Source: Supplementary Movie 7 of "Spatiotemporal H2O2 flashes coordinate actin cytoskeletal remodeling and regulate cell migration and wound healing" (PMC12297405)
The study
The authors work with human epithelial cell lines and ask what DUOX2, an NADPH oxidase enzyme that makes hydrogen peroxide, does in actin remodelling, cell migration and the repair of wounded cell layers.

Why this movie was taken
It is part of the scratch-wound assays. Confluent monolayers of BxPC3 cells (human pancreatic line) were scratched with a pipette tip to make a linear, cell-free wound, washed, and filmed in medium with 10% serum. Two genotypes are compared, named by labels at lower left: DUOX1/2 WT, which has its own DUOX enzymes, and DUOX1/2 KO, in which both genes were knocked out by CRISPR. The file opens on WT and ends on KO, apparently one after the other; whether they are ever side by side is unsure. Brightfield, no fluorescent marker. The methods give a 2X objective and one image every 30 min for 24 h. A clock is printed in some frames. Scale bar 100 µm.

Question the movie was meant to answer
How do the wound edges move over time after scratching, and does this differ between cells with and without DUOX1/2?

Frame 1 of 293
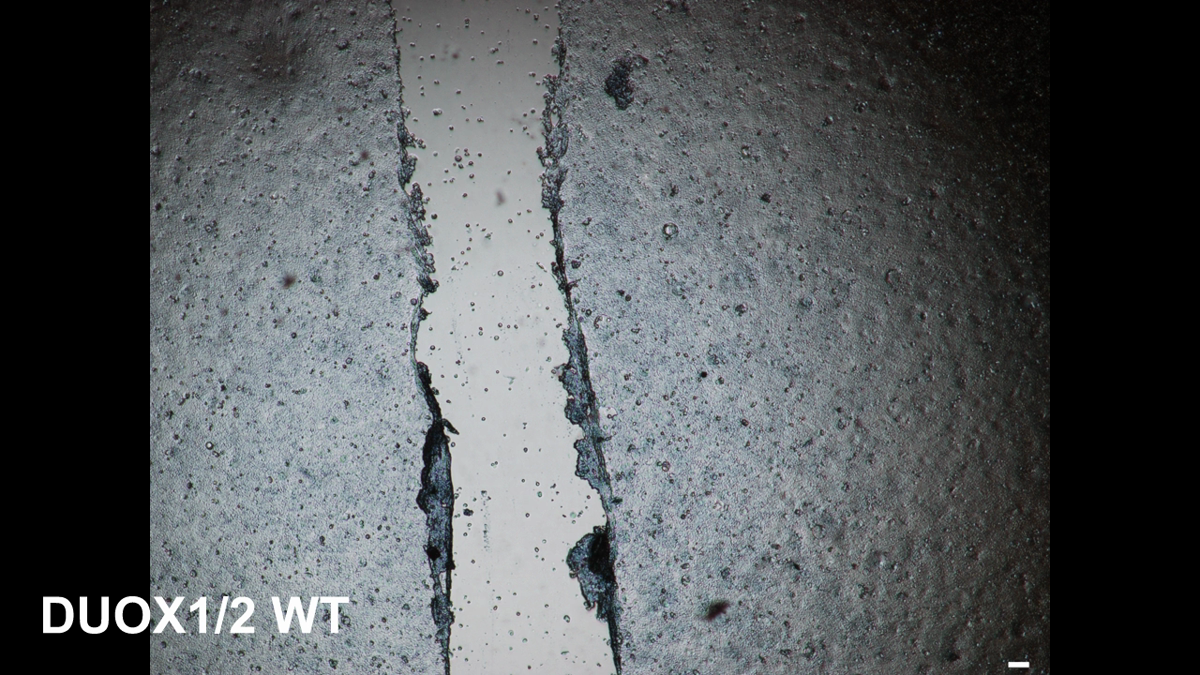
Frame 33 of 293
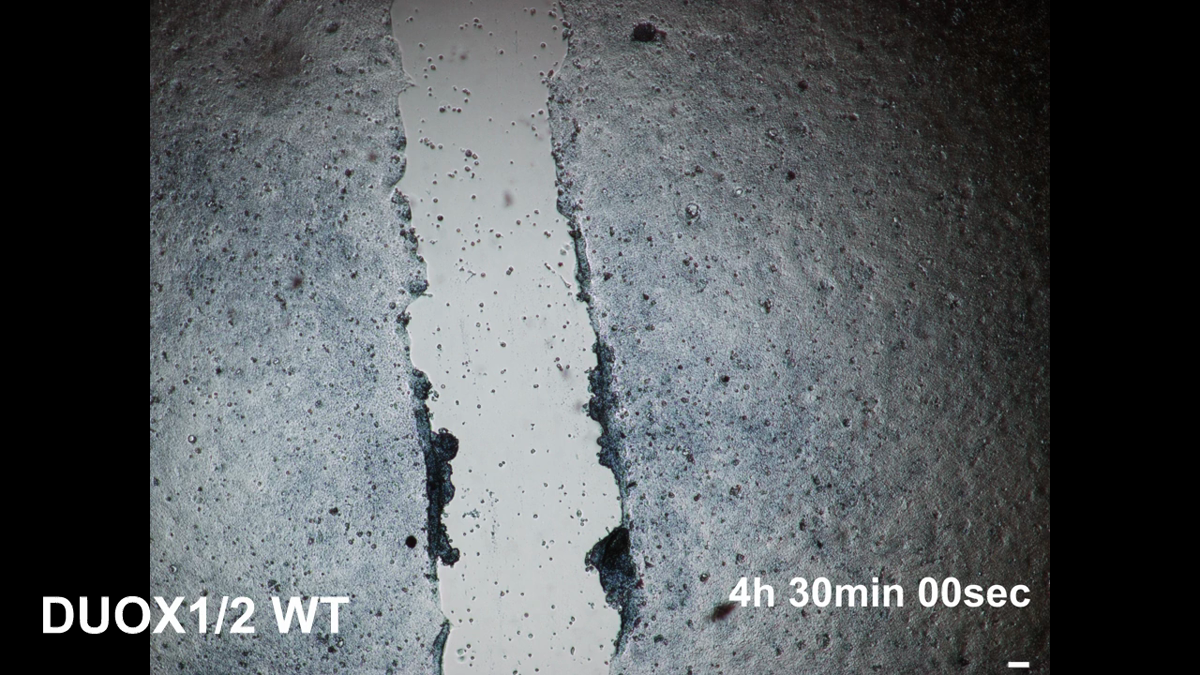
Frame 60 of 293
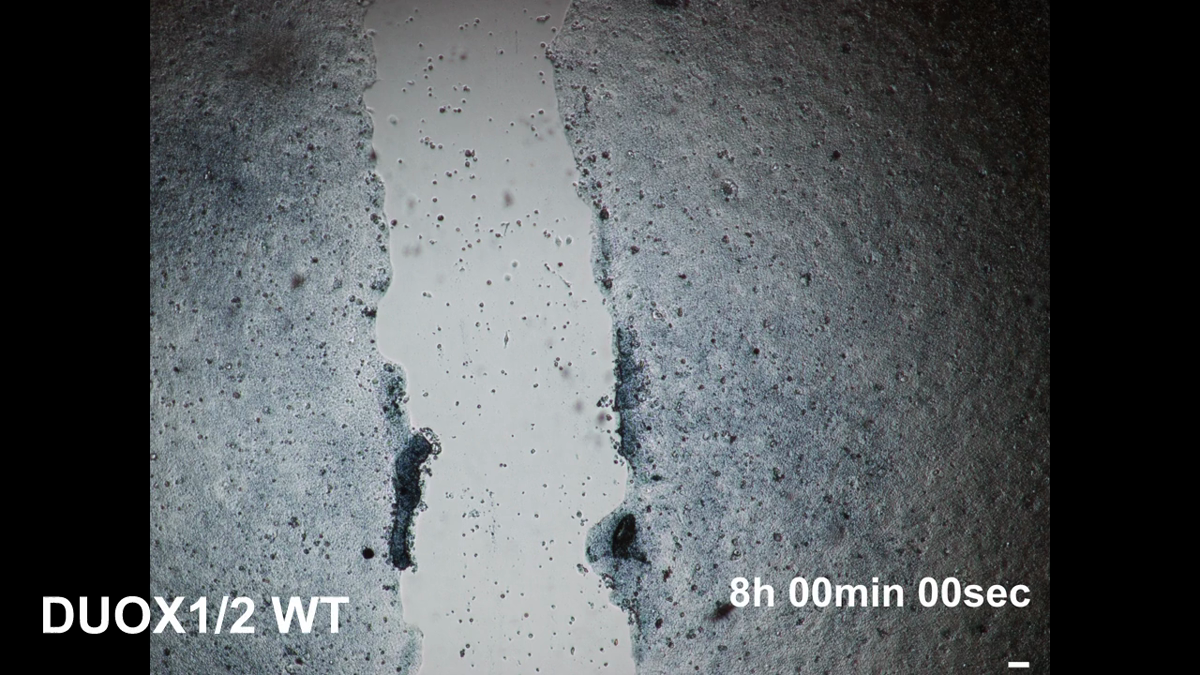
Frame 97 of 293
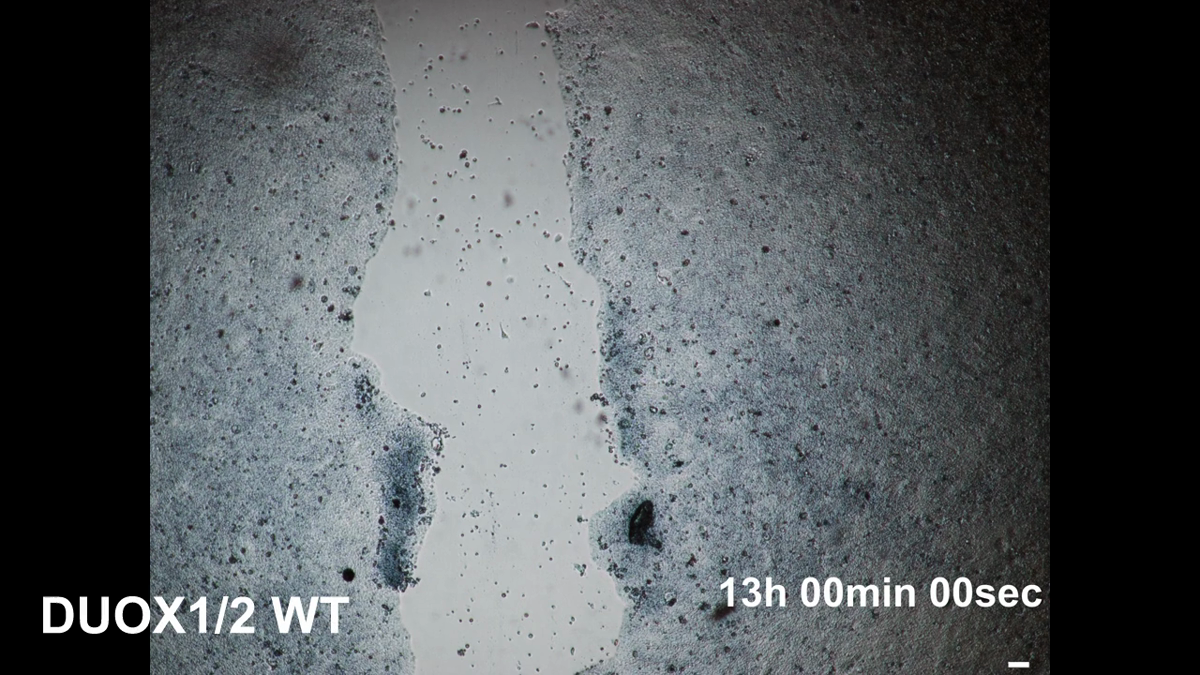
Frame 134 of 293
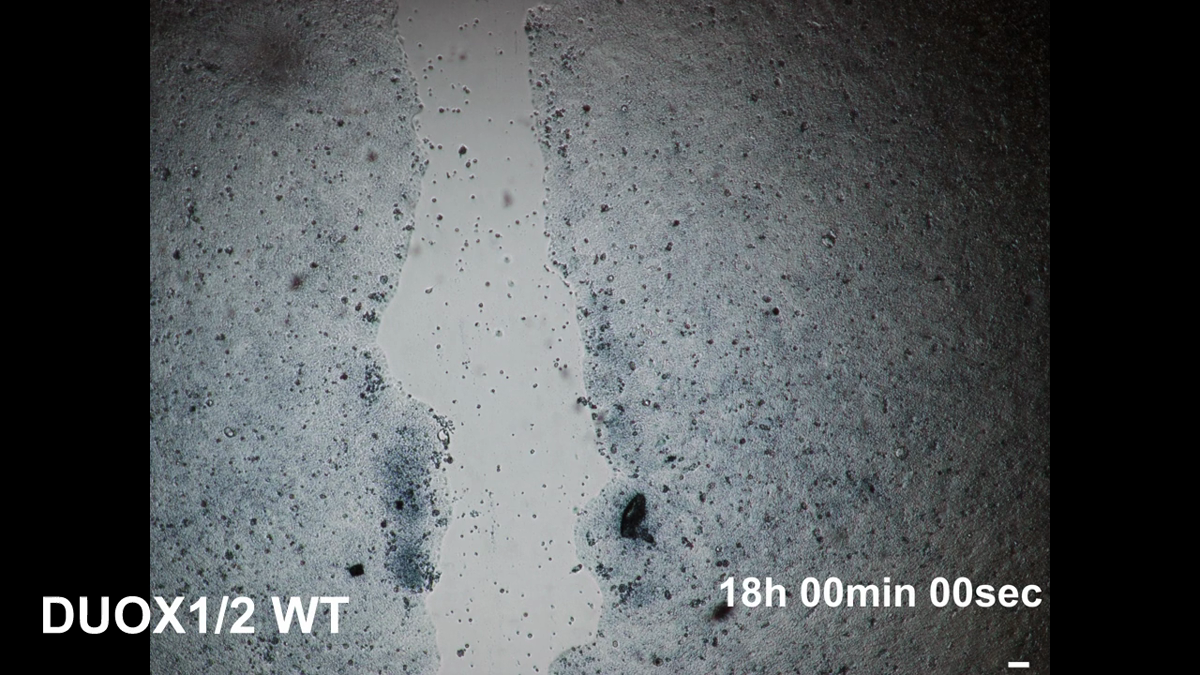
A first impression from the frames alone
Wild-type sheet withdraws for hours after a quiet period, then reverses, like an active dewetting-to-wetting switch. Seen: the wild-type margins are nearly still for about 2 h, then both flanks slide away from the wound until about 9-10 h while debris on the plastic stays put, and deep rows move about as far as the edge. The knockout margins only advance. Known: elastic recoil is faster and starts at once, and epithelial layers on a substrate can retract when junction-borne contractility outweighs edge traction. Inference: DUOX peroxide may shift that balance toward contraction or weaken substrate adhesion, so the genotype effect would be mainly on the direction of early tissue flow and only partly on crawling speed. The background predicts no retreat.

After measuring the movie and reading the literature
Wounded cell sheet backs away before closing
After a scratch, the one normal cell layer shown in this movie sits nearly still for about two hours, slides away from the wound until the gap is almost twice as wide, then turns round, while the one layer lacking DUOX1/2 only moves in; the source paper already reports this as the DUOX2-dependent 'retraction wave'.

What could not be tested comes first: no traction, myosin or adhesion data exist in these files, and the movie holds one wound per genotype. So the force behind the retreat stays open, and the role of DUOX rests on the paper's own replicates.

The motion itself is real. In the wild-type wound, tissue behind the edge had moved outward by 10 h in 32 of 32 row-by-side segments and the margin in 30 of 32. The gap grew from 102 to 197 px in 10 h and then narrowed to 126 px by 19 h; the knockout gap only narrowed, shut by about 12-13 h. Debris on the plastic stayed within 0.2 px per step during the retreat. A second wild-type wound, Movie 8, also retreated and came back, with debris still to 2 px. Knockout cells given Yoda1 did not retreat. That is 2 of 2 wild-type and 0 of 2 knockout wounds.

Some results go against the first reader, or against my first draft. The 2 h quiet phase is in 1 of 2 wild-type wounds; Movie 8 retreats from the start, and the paper's averaged width is already about 133% at 3 h. Onset is not equal at all depths: it runs edge-first on the left flank and deep-first on the right. Tissue retreat is weakly larger beside folded flaps, which keeps peeling alive, although the least flapped third still moved 322 µm on average.

Deep rows do move about as far as the edge, 0.31-0.46 mm by 12 h, and the far right tissue does not return when the front does. This was mapped in one wound.

Elastic recoil is unlikely, since it acts within minutes, while these retreats last hours. The best account is the paper's: scraping triggers a DUOX2-dependent retraction, lost in two knockout lines and with inhibitors, partly restored by H2O2. Barrier-removal gaps show no genotype difference, so scraping matters. Whether contraction rises or adhesion falls is untested, and 'dewetting' is a name rather than a finding.

The paper cites this movie for this result and plots it in Fig. 6 and Supplementary Fig. 6. PMC8577841 describes a related PIEZO1-linked edge retraction in keratinocytes. What remains is the block-like deep flow and its incomplete return, plus the fact that Movie 7 retreats later and further than the paper's average. Flow maps of replicate wounds, sorted by flaps, would show whether that follows DUOX or peeling.

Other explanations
1. Stage drift, focus or zoom: excluded for the retreat (<1%). Debris is static while the flanks move oppositely in Movie 7; debris also holds in Movie 8.

2. Passive elastic recoil: about 3%. Movie 7 is nearly still for 2 h and fastest at about 4-6 h; PMC3167843 reports retraction within minutes and over about 100 µm. Against this exclusion: Movie 8 starts at once, although it also runs for about 4.5 h.

3. Peeling of a folded or loosely held WT sheet: about 12% as main cause, plausibly a contributor. For: flaps on the WT edges, not the KO edges; tissue retreat correlates weakly with flap darkness (0.38). Against: the third of segments with least flap still retreats 322 µm on average (368 µm in the most flapped third), and margin retreat does not follow flaps (-0.13, p 0.48). The paper's barrier assay, without scraping, shows no WT/KO difference; this fits PIEZO1 signalling or peeling equally.

4. Density, clonal or well-position difference: about 5%. Not excluded by one wound per genotype; the paper's two KO lines and drugs argue against.

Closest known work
Nearest: PMC12297405 (opened), the source itself. Same cells and movie, same retreat, reversal and KO contrast. Left over: deep tissue flow and its one-sided return, in 1 WT wound.

PMC8577841 (opened in passages), nearest outside paper: keratinocyte scratch edges retract where PIEZO1 gathers, sometimes for hours; Piezo1 loss speeds closure. Same kind of event; edge regions, no DUOX, no millimetre-scale slide in the passages read.

PMC3167843 (opened in passages): retraction over many cell diameters after enzymatic denudation, within minutes and over about 100 µm; faster and shorter.

Abstract only, not opened: PMC8786814, theory of traction against contractility; PMC3629559, calcium and DUOX at fly wounds; PMC6110746 and PMC5990758, mechanics behind advancing edges.

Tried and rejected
Local-variance gap segmentation failed on debris (only the scale bar is used); a second version gave no output; replaced by a percentile texture filter checked on overlays. 'Simultaneous onset at all depths' was my first reading and is withdrawn: left and right flanks have opposite depth trends. 'Flap-free bands retreat too' was first stated without a test; now tested and kept for the tissue, with a weak flap correlation reported. KO early drift by far tissue was circular; replaced by a debris check. The quiet phase as a general feature was rejected (1 of 2). Ten literature searches at most were allowed, 8 used; none gave a closer case, but they cover open titles and abstracts only.

